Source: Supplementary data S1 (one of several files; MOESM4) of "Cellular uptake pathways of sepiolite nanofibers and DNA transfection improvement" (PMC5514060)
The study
Sepiolite is a natural fibrous magnesium silicate clay, considered as a carrier for DNA and other molecules. The authors add it to cultured cells and use fluorescence microscopy, time-lapse video, flow cytometry and electron microscopy to study how fibers and cells interact.

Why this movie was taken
To follow fibers and living cells over time. The cells are probably V79 Chinese hamster cells, but the paper does not state the line or the sepiolite dose for the video; human U2OS cells are also used in the study. Green is presumably the weak natural fluorescence of sepiolite, with no added dye; grey is the transmitted-light (apparently phase contrast) image of the cells. Single panel with black side borders. The printed clock runs from 0 to about 7 h 41 min 35 s; about 72 distinct frames, so roughly 6.5 min apart if evenly spaced. Scale bar 7 µm.

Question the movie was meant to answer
Where are the sepiolite fibers relative to the cells, and does this change over time?

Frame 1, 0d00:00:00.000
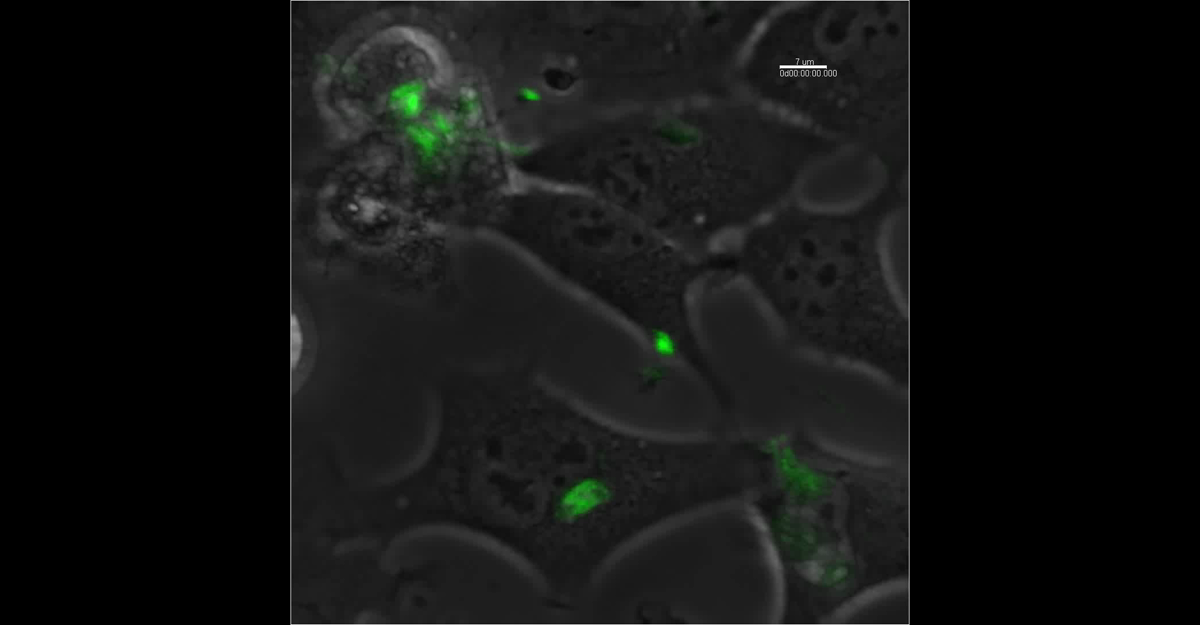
These are adherent mammalian cells, probably V79 fibroblasts, sharing their dish with sepiolite, whose weak natural fluorescence reports where the clay is. In a related sepiolite preparation, single fibers were about 15 nm thick and mostly 200–400 nm long, and they aggregated spontaneously [PMC5093858], so each patch here, several micrometres across, must be a bundle or aggregate. Cultured cells constantly ruffle their membranes and internalise surface material; small particles can enter by endocytosis, while larger clumps would need macropinocytosis or phagocytosis-like engulfment. Stiff fibers might also pierce the membrane directly. The movie asks whether clay stays outside, enters, moves within cells or leaves.

At the start, most cells are flat and attached, with granular cytoplasm and intact nuclei holding dark nucleoli; the smooth areas between their phase-bright borders are probably bare substrate. Sepiolite has already met the cells. One compact aggregate lies beside a nucleus in the lower cell, where an internalised load might sit, though a single view cannot exclude clay resting on top. Another touches a cell margin, a fainter bundle lies beside the nucleus of an upper cell, and diffuse clay spreads over a vesicle-rich cell next to the lower one. The largest deposit is tangled with a rounded, coarsely granular mass, possibly a stressed or dying cell with debris; whether sepiolite caused this cannot be judged yet.

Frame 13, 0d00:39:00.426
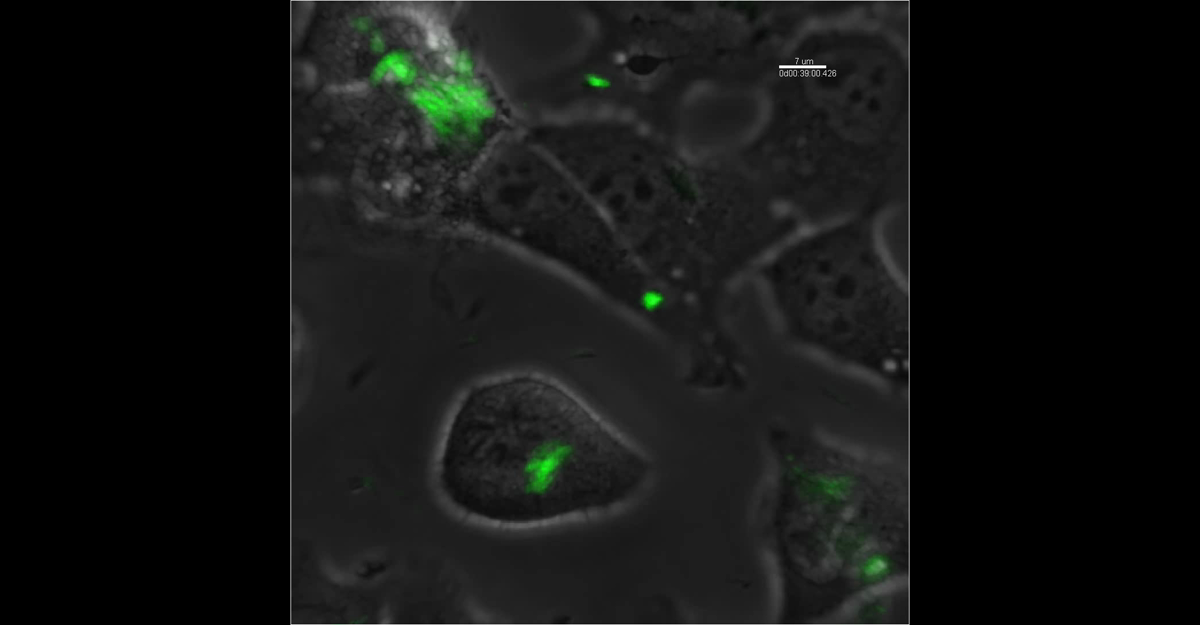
The lower cell gives up its broad attachment and pulls inward, most abruptly between about 6 and 13 minutes, then more slowly into a thick teardrop with a brighter phase edge. Actomyosin contraction and loosening of focal adhesions probably drive this. Its nuclear outline and nucleoli become hard to see, and dark, thread-like texture appears, so this may be mitotic rounding with chromosomes condensing; stress-induced retraction remains possible, and only division or death will settle it. The sepiolite aggregate turns but stays within the shrinking cell, so it is firmly bound or internalised rather than loosely resting there.

The neighbouring cell's marginal aggregate now sits just inside its border, as rearward membrane flow or early engulfment could produce; its passing dimness may reflect focus. Small fibres still come and go over bare substrate, so unbound clay remains available. Sepiolite looks more extensive and fibrous in the granular mass, but focus could explain that without new uptake.

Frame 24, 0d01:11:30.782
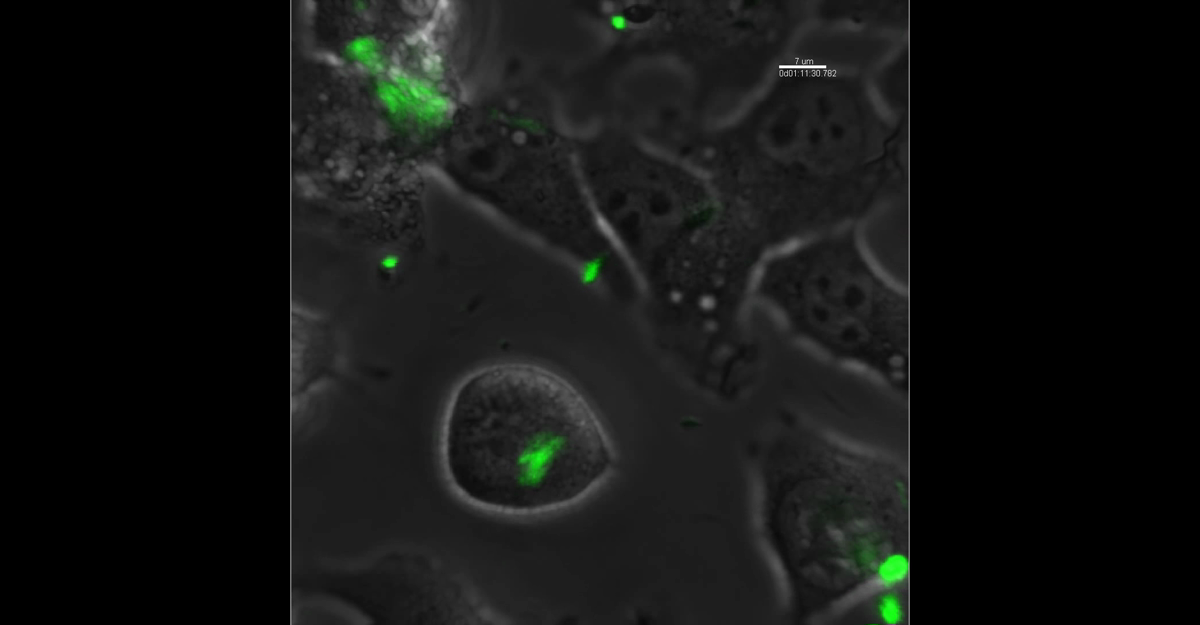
The lower cell keeps rounding, drawing in its pointed tail until only a small tip still seems anchored. It stays smooth, without the blebbing or fragmentation expected of apoptosis, and dark threads beside the aggregate persist for much of the interval. Mitosis is therefore somewhat more likely, but there is no clear metaphase plate or furrow yet. The sepiolite keeps its size and place to one side of the threads, so it is stably held without having stopped the shape change.

The neighbouring cell shifts toward the granular mass, nucleus included, and its marginal aggregate travels the same way, turning but remaining at the free edge. This corrects my earlier hint of inward movement: the clay looks tethered at the surface, probably dragged by migration and cortical flow, with no sign of engulfment.

Bright aggregates now also sit at the border of the lower neighbouring cell, and another appears below the granular mass. Clay arriving from the medium could explain both, though focus may contribute to the brightness.

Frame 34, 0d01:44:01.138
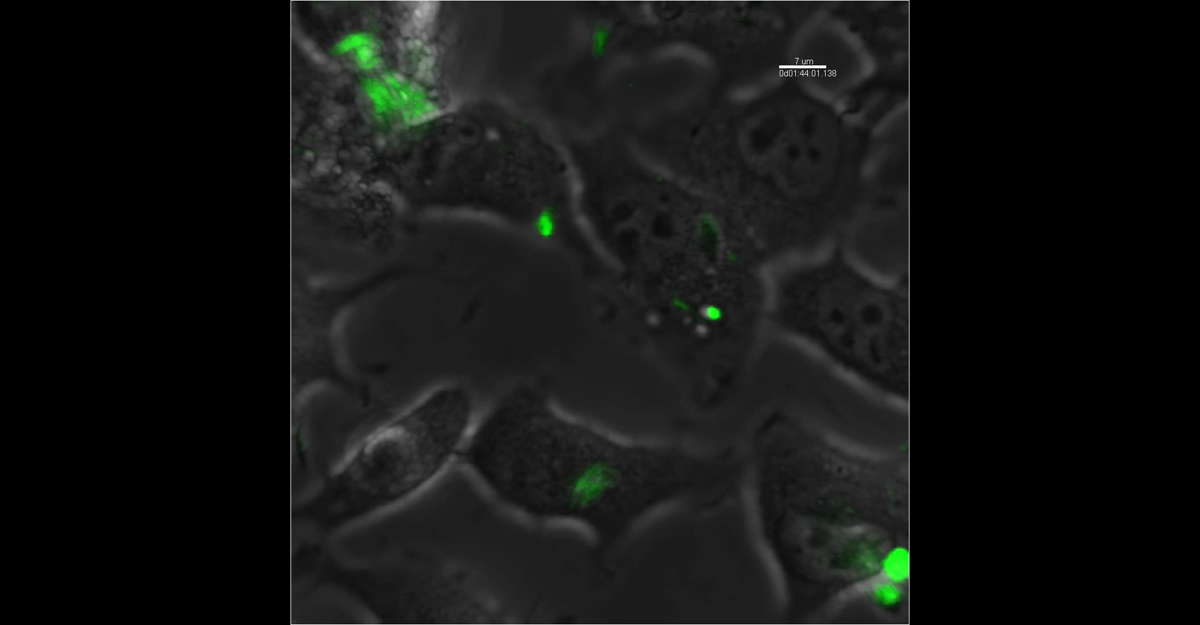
The lower cell divides, which settles the earlier question: its rounding was mitotic. By about 1 h 25 min it is nearly round, with the sepiolite shifted toward one side. By 1 h 31 min a furrow separates two daughters, presumably cut by a contractile actomyosin ring. The clay-bearing daughter flattens within about 6.5 min as adhesions re-form, while its sister is still refractile and spindle-shaped at 1 h 44 min; a narrow contact between them may be the midbody bridge. All the visible aggregate goes to one daughter, as expected for a single bulky load with no machinery to share it. Its later dimness may reflect flattening and focus rather than loss. Rounding to furrowing took roughly 80 minutes, perhaps slow, but without untreated cells sepiolite cannot be blamed.

The upper cell holding the faint bundle, now central among its neighbours, seems to take up a second load. Clay lies at its ruffling lower margin at 1 h 18 and 1 h 25 min; at 1 h 31 min a compact particle sits several micrometres inside, and by 1 h 37 min it lies among phase-bright vesicles and stays there. Macropinocytosis is plausible, but the particle could still lie on top. The older bundle remains beside the nucleus. The neighbour's marginal aggregate shifts back and forth yet remains at the edge, consistent with surface tethering.

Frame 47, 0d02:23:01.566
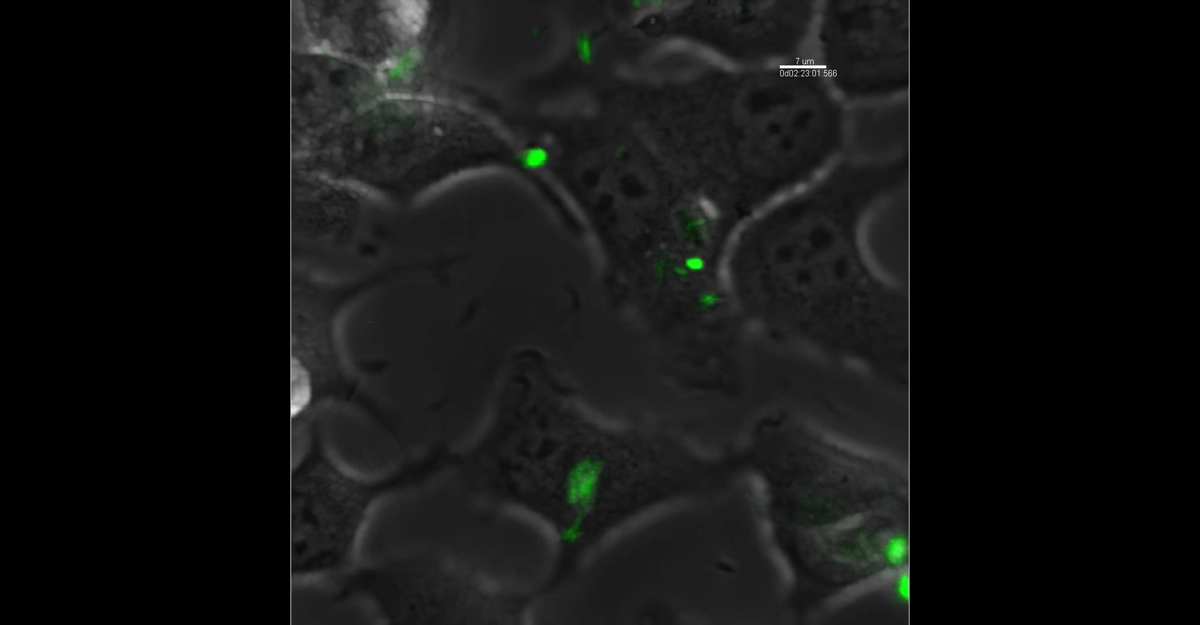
The sepiolite-bearing daughter returns to interphase with its load: it flattens, and by 2 h 23 min dark nucleoli are visible beside the aggregate, so the earlier dimming was not loss. From about 2 h 16 min sepiolite also trails toward the cell's lower extension. Fibers may be drawn out of the bundle as the cell spreads, though newly caught ones could look the same. The sister moves away and also regains nucleoli, with no visible clay.

Between 2 h 10 and 2 h 16 min most of the large deposit abruptly leaves view and the granular mass retreats, uncovering flat, granular cytoplasm. A blurred remnant stays over it at 2 h 23 min, so part of the clay is still there out of focus. Detachment with the lifting mass is likelier than rapid uptake.

The neighbour pulls up its free edge, and its aggregate rides along to the junction with the central cell, still at the surface. The central cell probably captures more clay: a dark fiber at its ruffling lower margin at 2 h 04–2 h 10 min is followed by a fluorescent piece just inside at 2 h 16 min, which lies farther inward at 2 h 23 min. Retrograde membrane flow or macropinocytosis would do this. Its compact particle dims and returns, its older bundle stays beside the nucleus, and its phase-bright vesicles fade; internalisation remains unproven.

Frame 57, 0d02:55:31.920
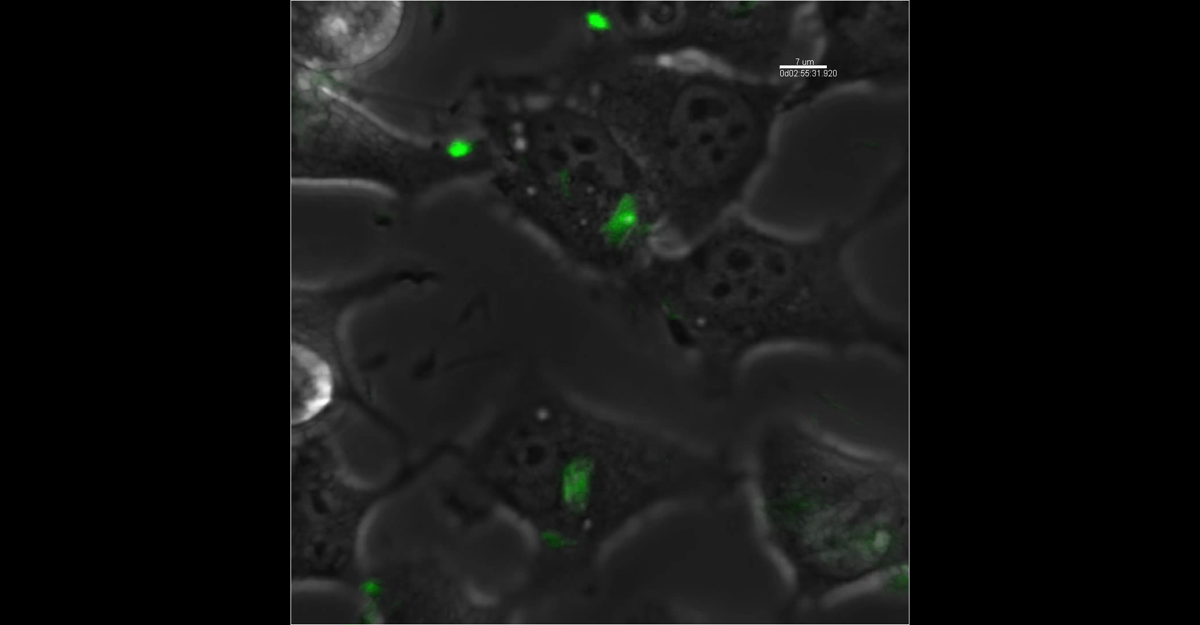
The central cell pulls in its lower extension and shifts toward its upper neighbours, probably by actomyosin-driven rear retraction, and its sepiolite travels with it. The scattered pieces draw together and lie nearer the nucleus by 2 h 55 min. Travelling with the cell shows firm attachment; gathering beside the nucleus would fit dynein-driven transport of endosomes, but surface flow or simple shrinkage could do the same. From 2 h 29 to 2 h 42 min the compact particle lies against one end of the dim, pale-rimmed bundle that this cell has held beside its nucleus since the start, and by 2 h 55 min the two overlap in one bright mass. Two separately acquired loads therefore reach the same place, as shared traffic or shared surface flow would produce. The right-hand cell spreads into the vacated space.

The neighbour withdraws from the junction, dragging its marginal aggregate back, which reinforces surface tethering. The loaded daughter keeps its bundle, but the trailing piece is now separate. Its sister meets clay at its margin for the first time, at 2 h 29 min, and a further tuft sits on the cell beneath it from 2 h 42 min. The granular mass resolves into a sharply rounded cell, so my "debris" reading was too broad; mitosis and dying both remain possible.

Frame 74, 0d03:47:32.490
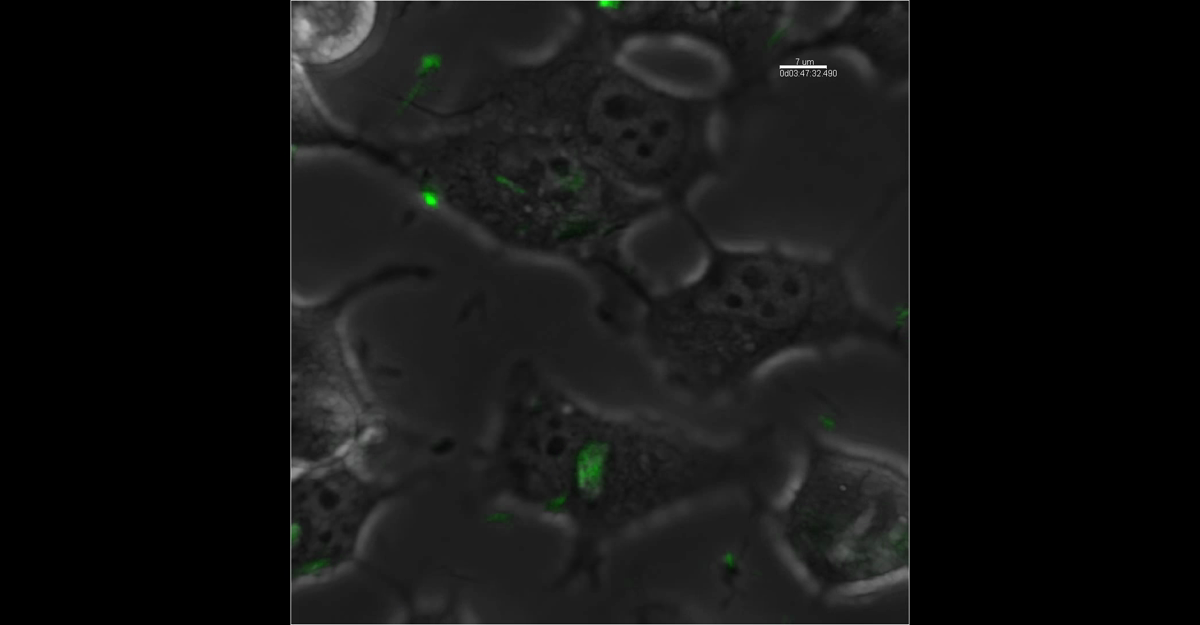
The sister daughter, free of visible clay after division, gains sepiolite of its own. A tuft sits on the margin of the cell beneath it until 3 h 15 min; by 3 h 21 min clay lies about 6 µm away, where the two cells touch, and at 3 h 28 min it is within the sister's outline near the nucleus. It remains there or along the lower border to 3 h 47 min. Capture at the contact followed by early uptake would fit, but clay riding on top is not excluded.

In the central cell the overlapping loads come apart again: the compact particle and the lens-shaped bundle are distinct by 3 h 15 min, and the thin fiber near the nucleus was already separate, so the clay is rearranged rather than broken up. By 3 h 41 min the particle blurs over the nucleus, which does not show entry into it.

The neighbour's marginal aggregate dims to a dark spot at 3 h 21 and 3 h 28 min, probably through tilt or focus. At 3 h 34 min a bright aggregate sits about 5 µm away on the central cell's free edge, while a dark smudge remains near the old site; hand-over and a second aggregate both remain possible. The first daughter keeps its bundle, and its separate piece moves closer. Beside the sister, a rounded cell loses its bright rim and shows bleb-like bumps; post-mitotic respreading and injury both remain possible.

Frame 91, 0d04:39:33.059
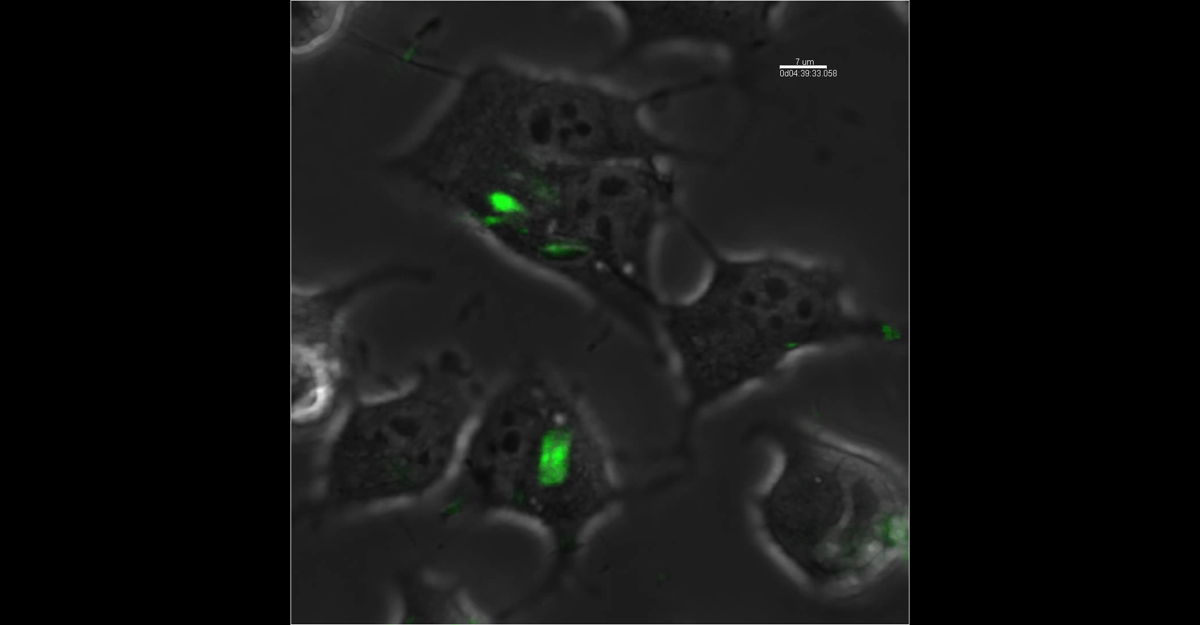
The central cell gathers its sepiolite inward while it retracts its tail, and clay moves from edge to interior. The bright aggregate sits on its free edge until 4 h 00 min; at 4 h 07 min an elongated bundle lies only about 2 µm away, just inside the border, and at 4 h 20 min a compact aggregate stands beside that bundle and then stays near the nucleus. Such small steps make turning and inward movement likelier than loss and replacement. Cortical flow or macropinocytosis followed by dynein-driven transport could carry it, but clay riding on top is not excluded. The particle over the nucleus blurs into a ring and is lost by about 4 h 20 min; a defocused body probably lies above or below the nucleus rather than inside it. The lens-shaped bundle near the lower margin persists throughout, so it is stably held. The upper neighbour slides alongside, its nucleus shifting roughly 10 µm.

The first daughter draws in its sides but keeps its main bundle; the separate piece reaches its side, then fades. Its sister migrates back against it with intact nucleoli, while the clay it acquired, clearly beside the nucleus at 4 h 00 min, dims from 4 h 20 min, through focus or loss. The blebbing cell beside them stays bumpy and becomes more refractile, making injury likelier than respreading.

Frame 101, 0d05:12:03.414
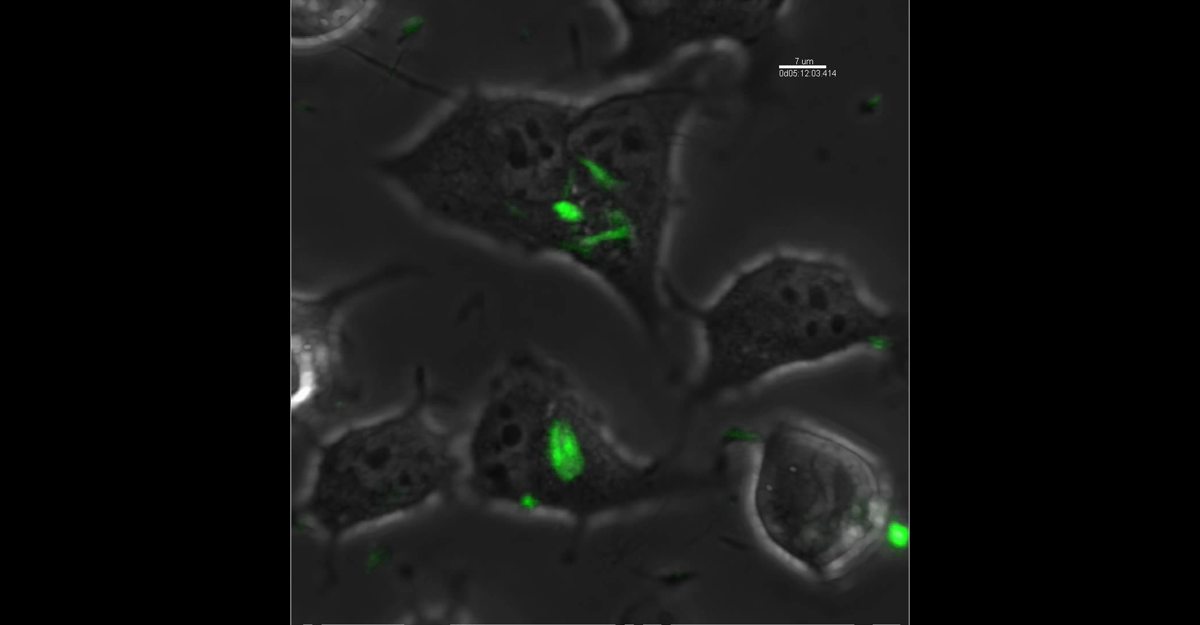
The central cell repositions itself and carries its sepiolite with it. Its nucleus slides beside the upper neighbour's, while the compact aggregate travels nearly 10 µm in the opposite direction to that neighbour's nucleus, so the central cell probably owns it. From about 4 h 46 min several elongated bundles are also distinct, and they turn separately and gather in the granular cytoplasm behind the nucleus. Dynein-driven transport of clay-filled compartments could focus them there, but flow of the cell surface remains possible. The lens-shaped bundle becomes hard to follow near 5 h, through tilt or overlap.

The daughter keeps its main bundle while extending a broad protrusion, so this load still permits spreading. Its sister pulls away from their shared border; the sister's faint clay is barely visible at 4 h 46 min but shows again along the lower border by 5 h 05 min, so focus explains at least part of its dimming. A thick, vesicle-rich cell beyond the daughter contracts, leaving a bright aggregate just outside its margin; faint signal persists among its vesicles, hinting at uptake, but surface clay could look similar.

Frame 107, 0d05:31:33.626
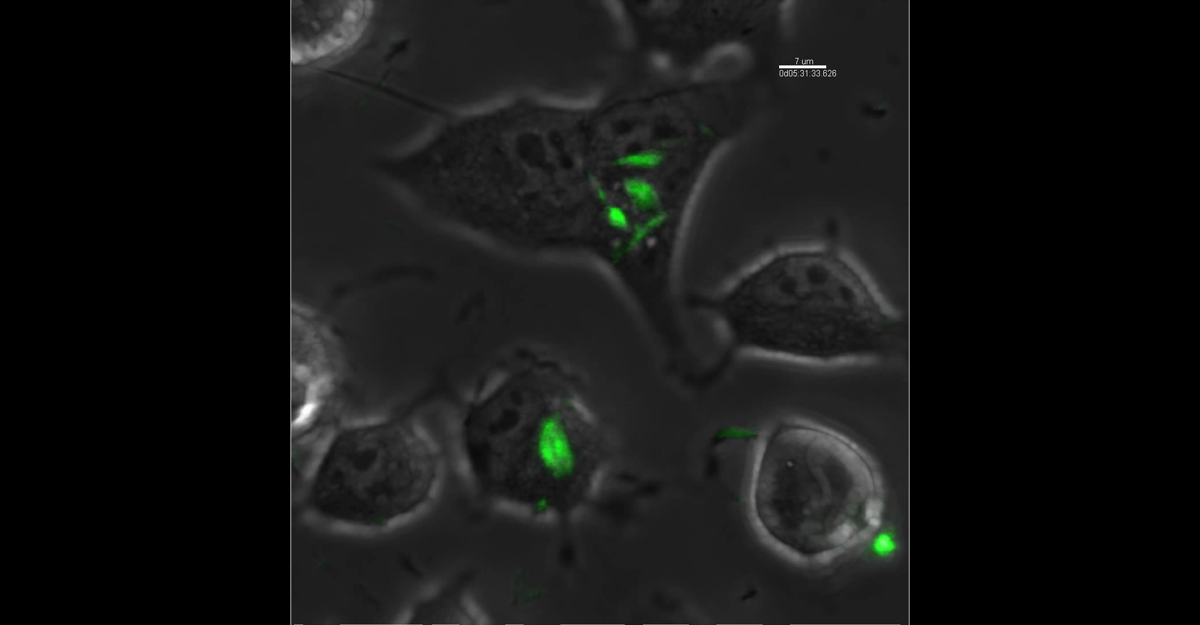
The central cell shifts away from its upper neighbour, and its sepiolite moves as a group with it. The group barely moves until about 5 h 18 min, then advances quickly by 5 h 25 min. The compact aggregate ends up about 7 µm along, farther than the nucleus, and the bundles pack behind and partly over the nucleus. Shared movement strengthens the case that this cell owns the load. Pale vesicles now lie among the fibers, so macropinosomes or endosomes could hold some of them, though no enclosing membrane is resolved. Its lower extension thickens and lengthens toward the right-hand cell, probably by actin-driven protrusion.

The daughter withdraws its broad protrusion and becomes compact, with ruffles on one edge. Its nucleoli remain visible and it divided only four hours ago, so contraction is likelier than mitosis; the bundle stays put.

A fiber trails from the right-hand cell's edge at 5 h 18 min and is then lost, through release or focus. The vesicle-rich cell's bright aggregate stays outside its margin, with no engulfment visible.

